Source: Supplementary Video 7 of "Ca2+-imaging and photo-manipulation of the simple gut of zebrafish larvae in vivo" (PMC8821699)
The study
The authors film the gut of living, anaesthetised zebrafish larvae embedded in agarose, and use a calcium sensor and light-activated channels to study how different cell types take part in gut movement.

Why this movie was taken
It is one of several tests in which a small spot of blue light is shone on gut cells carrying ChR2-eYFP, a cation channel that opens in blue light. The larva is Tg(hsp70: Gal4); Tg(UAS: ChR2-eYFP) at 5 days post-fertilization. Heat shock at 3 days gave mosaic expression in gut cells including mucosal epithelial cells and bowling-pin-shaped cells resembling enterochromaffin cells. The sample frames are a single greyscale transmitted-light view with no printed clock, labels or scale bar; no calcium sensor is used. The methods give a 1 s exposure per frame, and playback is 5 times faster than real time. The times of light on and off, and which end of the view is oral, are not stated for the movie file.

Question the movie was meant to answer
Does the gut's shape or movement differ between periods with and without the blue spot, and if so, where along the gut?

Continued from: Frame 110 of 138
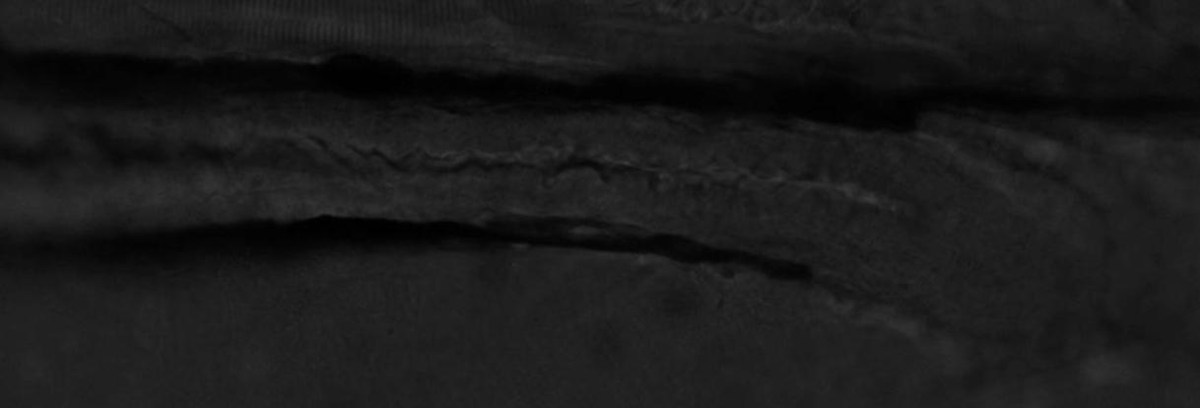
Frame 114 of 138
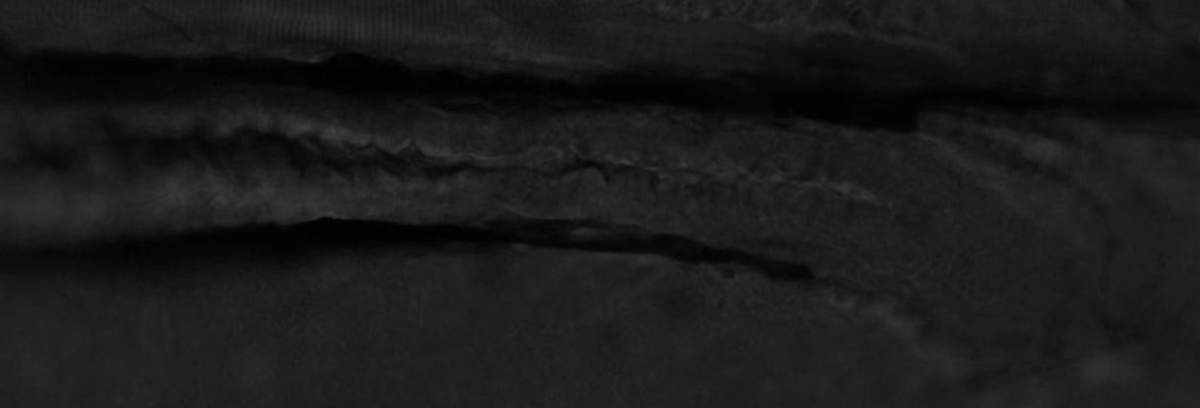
The gut starts a new movement in the dark, about 20 frames after the second pulse, and it spreads toward the bend, supporting the hint at frame 110. The mottled band in line with the lumen, farthest from the bend, darkens and broadens through frame 112. Its leading edge then reaches the wavy mucosa at frame 113, and by frame 114 that seam has become dark, oblique pleats with deep ventral grooves. The mucosa just ahead of them flattens, while the bend-side folds change little.

Muscle farther up the tube is probably pushing folded epithelium or luminal material toward the bend, parting the closed surfaces. This is the clearest directional spread so far and may be part of a propagating wave, but the outer wall barely moves and no ring is visible; rolling of mucosa into focus could look similar. Because it begins well away from the spot without light, spontaneous motility is the simplest explanation, although a delayed after-effect cannot be excluded.

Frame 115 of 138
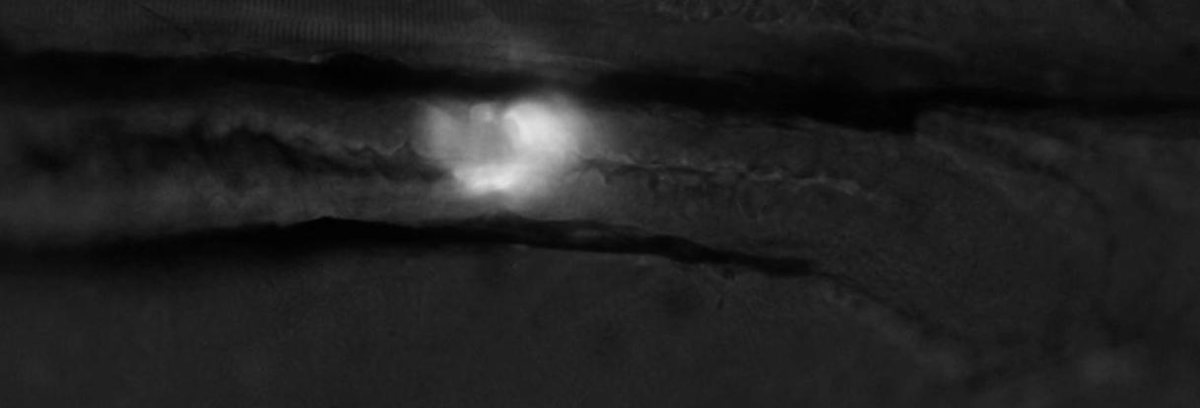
The third blue-light pulse has begun after 23 dark frames, so ChR2 should be opening and depolarising its carrier cells while the gut is already in the middle of a movement. The eYFP glow now shows a bright, rounded dorsal lobe on the bend side, a dimmer dorsal area beside it and a bright ventral strip. This differs from both earlier onsets, so the spot has probably caught another arrangement of the mosaic mucosa.

Away from the bend, the dark oblique pleats of frame 114 flatten into a longer, darker seam that runs up to the lit segment. The movement that began in the dark is probably still drawing out this epithelium or slightly parting its surfaces, though rolling could look similar. Toward the bend, the folds soften only a little.

The small ventral arch beneath the spot was present before the light and keeps its place, and no ring forms. None of this can yet be credited to ChR2, and the ongoing movement will make later changes under this pulse harder to attribute.

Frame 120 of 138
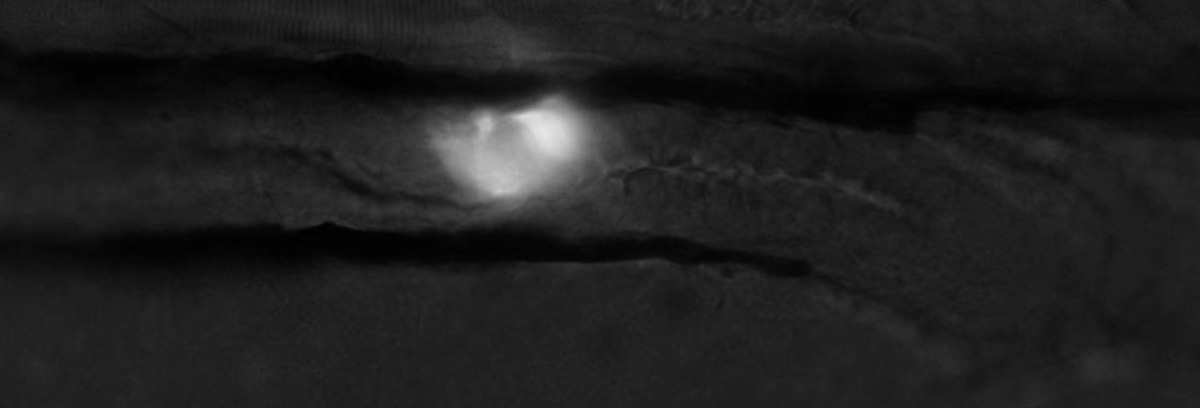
The movement that began in the dark arrives at the illuminated segment as a travelling bulge. Away from the bend, dark, grooved pleats gather at frame 117, crowd toward the spot with deep ventral grooves at frame 118, shrink to a few folds at frame 119 and are gone by frame 120. The ventral wall bows outward with them, by over a tenth of the gut's depth: first beneath the pleats at frame 118, then beneath the near edge of the spot at frames 119 to 120. The apparent arch under the light at frame 118 is a stretch not yet pushed outward, so it need not be a contraction.

Muscle farther up the tube is probably driving folded mucosa or contents toward the bend. In other zebrafish larvae, spontaneous waves in the intestine run from the oral to the anal end (PMC5130169), which fits this direction if the bend leads to the vent. The body shifts slightly at frames 117 to 119, but far less than the wall does. No ring closes.

The lumen seam beside the spot is pushed ventrally by about a quarter of the gut's depth by frame 120, and the ChR2-eYFP mucosa rounds up dorsal to it. Since the wave started before this pulse, ChR2 may modify it but did not initiate it during this pulse.

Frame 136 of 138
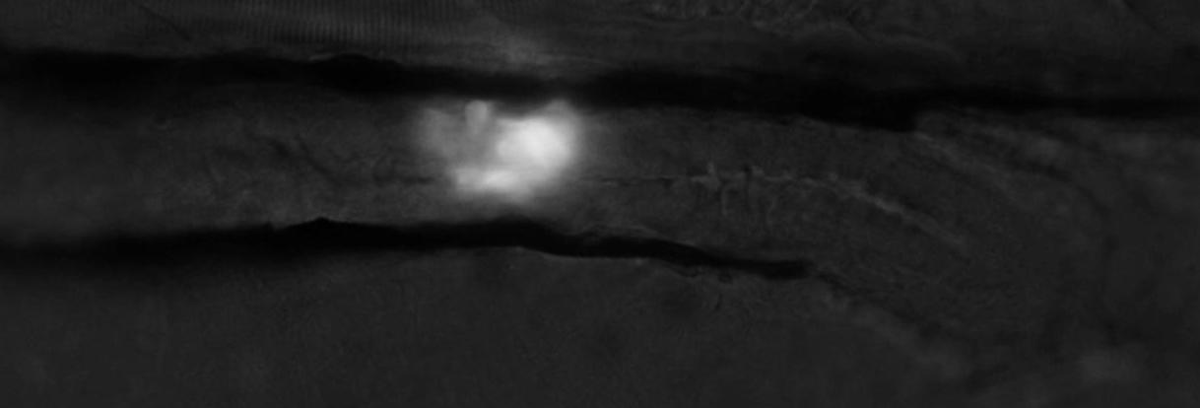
The bulge passes the illuminated segment, and the gut keeps moving vigorously on both sides while the light stays on. The outward bow of the ventral wall is largest beneath the spot at about frames 121 to 123, and the wall on the bend side is pushed out from frame 122. At the same time, the dark ventral seam away from the bend fades and the scalloped folds beside the spot give way to compact grooves crossing the seam farther toward the bend. A propagating wave of muscle activity carrying folded mucosa or contents ahead of it probably explains this sequence, although the grooves then stay in place.

The lit ChR2-eYFP mucosa alternates between a fuller mass and a smaller, drawn-out wedge about every five frames. Rhythmic muscle tension probably tugs it back and forth, as in the second pulse, but the true rhythm may be faster than these exposures resolve.

By frame 136 the outward bow has mostly gone from the near edge of the spot but remains toward the bend, which leaves a peak in the wall between them; oblique folds return away from the bend. The lumen seam has eased partway back dorsally while the light is still on. No ring closes, so a sustained circular contraction is not evident.

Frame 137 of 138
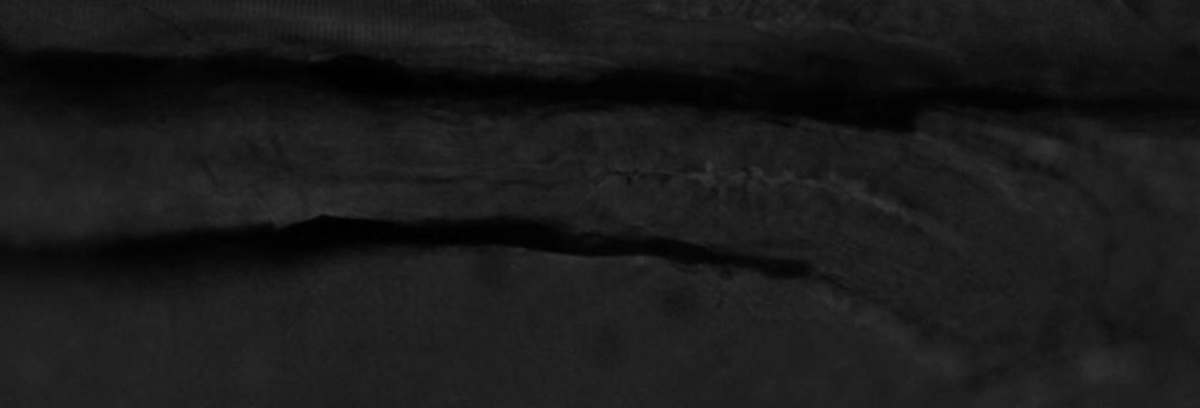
The third blue-light pulse has ended after 22 frames (115 to 136), so ChR2 should be closing while the gut is caught in another lengthwise pull. Away from the bend, the oblique folds of frame 136 flatten into faint, nearly parallel lines. The mucosa uncovered at the spot is similarly smooth, with a thin, closed seam that becomes crooked only at its bend-side edge. Muscle is probably drawing this stretch out, while the epithelium nearer the bend keeps its grooves, slightly softened. Trunk texture also changes, so a focus or body shift may contribute.

The ventral arch beneath the spot becomes broader and less peaked, and the gut keeps about the same width. Any circular tone there is therefore weak, again with no ring. This pull could be a light-off response, but the similar one at frame 91 began before its pulse ended, and the one at frame 68 occurred in the dark. Spontaneous motility remains the simplest explanation, and with almost no dark frames left, the movie cannot show whether the gut settles after this pulse.

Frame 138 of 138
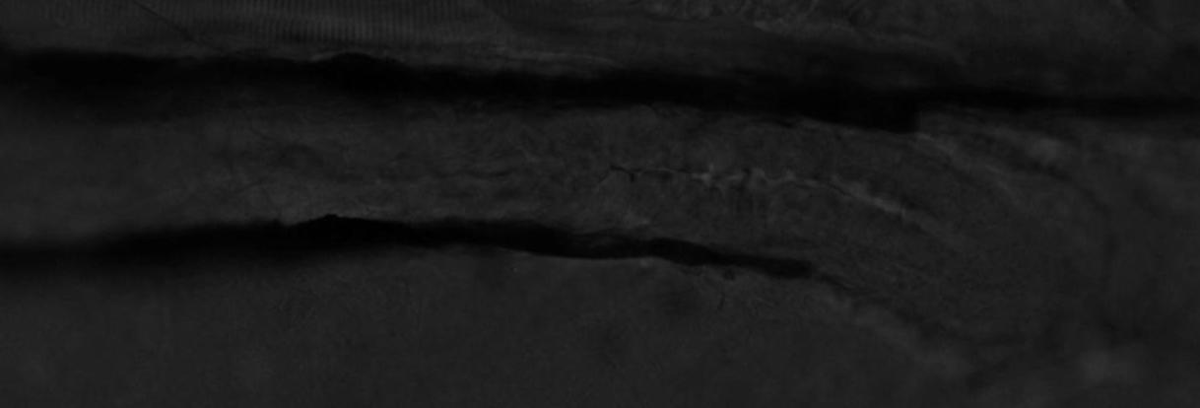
The gut is probably starting to release the lengthwise pull seen at light-off. Away from the bend, the faint parallel lines turn into a slightly wavy seam with small oblique creases, and the peak of the ventral arch slips a little toward the bend while the dorsal pigment stays in place. Both fit longitudinal tension easing and the epithelium relaxing back that way. Toward the bend, the seam thins and its ventral grooves fade, but trunk striations also sharpen, so refocusing may explain part of this. No ring forms, and a single step cannot show recovery from ChR2 activation.

Across the three pulses, the lumen beside the spot was pushed ventrally each time, and after the first two pulses it moved back and the gut calmed within about five frames of darkness. Only the first pulse met a nearly quiet gut, and only then was the activity confined to the side away from the bend; the movements of the second and third had begun in the dark. A light effect is therefore likely but not isolated. Separating it would need more pulses given to a resting gut and ChR2-negative siblings.

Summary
The larval gut is a folded mucosal tube moved by thin smooth muscle, which enteric neurons can tune. When muscle shortens or pulls the tube, the softer epithelium pleats or flattens, and the lumen seam shifts. Before light, the mucosa crumpled by about frame 7, was almost still by 13 to 19, then began to unfold by 20 to 23. Blue light excited ChR2-eYFP mucosa at frames 24 to 46, 69 to 91 and 115 to 136 (about 23 s each if frames are 1 s apart). In the first pulse, the seam beside the spot moved ventrally, pleats retreated from the spot at frame 28, and vigorous folding followed away from the bend while the bend side stayed quiet to about frame 43. The gut calmed by frame 52, then moved again in the dark (about 56 to 68). In the second pulse, both sides moved; calm returned by frame 97. A further movement began in the dark at about 110 and travelled toward the bend as folds and an outward bulge of the ventral wall, passing the spot at 119 to 123. Movement stayed strong to the end. The dorsal pigment band hardly moved, but the ventral one bowed outward by up to about a sixth of the gut's depth. No closing ring appeared.

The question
Yes in part: shape and movement differ with light, although spontaneous motility overlaps. In every pulse, the lumen at the edge of the spot away from the bend was pushed ventrally, by about a fifth to a quarter or more of the gut's depth, with the dorsal mucosa thickened above it. After both completed pulses it moved back and folding subsided within about five frames. This is an asymmetrical local deformation; a local constriction is possible, but the wall does not narrow all round. The clearest case is the first pulse, which met a nearly still gut: activity rose away from the bend, probably the oral side, and not toward it. That restriction failed in the second and third pulses, when the bend side moved about as strongly. Their movements also began before the light, and strong movement occurred in the dark at 59 to 68. A ChR2 contribution is therefore likely but not proven here. In the study's GFP control, comparable light did not raise gut movement, whereas it roughly doubled or tripled near ChR2-bearing muscle, so blue light alone is an unlikely cause; those larvae were older and carried the proteins in muscle.

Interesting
First, the lumen is offset, not ringed. Depolarised cells may recruit muscle on one side, or the tube may roll. The offset eased partway under steady light in the later pulses; fatigue could do this, and long illumination can silence some ChR2-bearing neurons elsewhere (PMC3904216). My confidence is high in the offset, moderate that light promoted it. Pulses delivered to a resting gut, with volumetric imaging of the wall, would tell.

Second, a bulge travelled toward the bend from frame 118, starting in the dark well away from the spot. In other larvae, spontaneous intestinal waves run from oral to anal (PMC5130169), so this is probably a natural wave that coincided with the pulse. My confidence is moderate to high for the travel, lower for what was carried. Muscle calcium imaging and labelled luminal contents would test it.

Third, the lit mucosa was tugged back and forth about every five frames in the second and third pulses. This may be a muscle rhythm, and it means a fixed spot stimulates changing cells. It cannot be tested in the dark here, since the patch is visible only under excitation. My confidence is moderate for the repetition, low for its period; faster imaging with a non-activating marker would settle it.

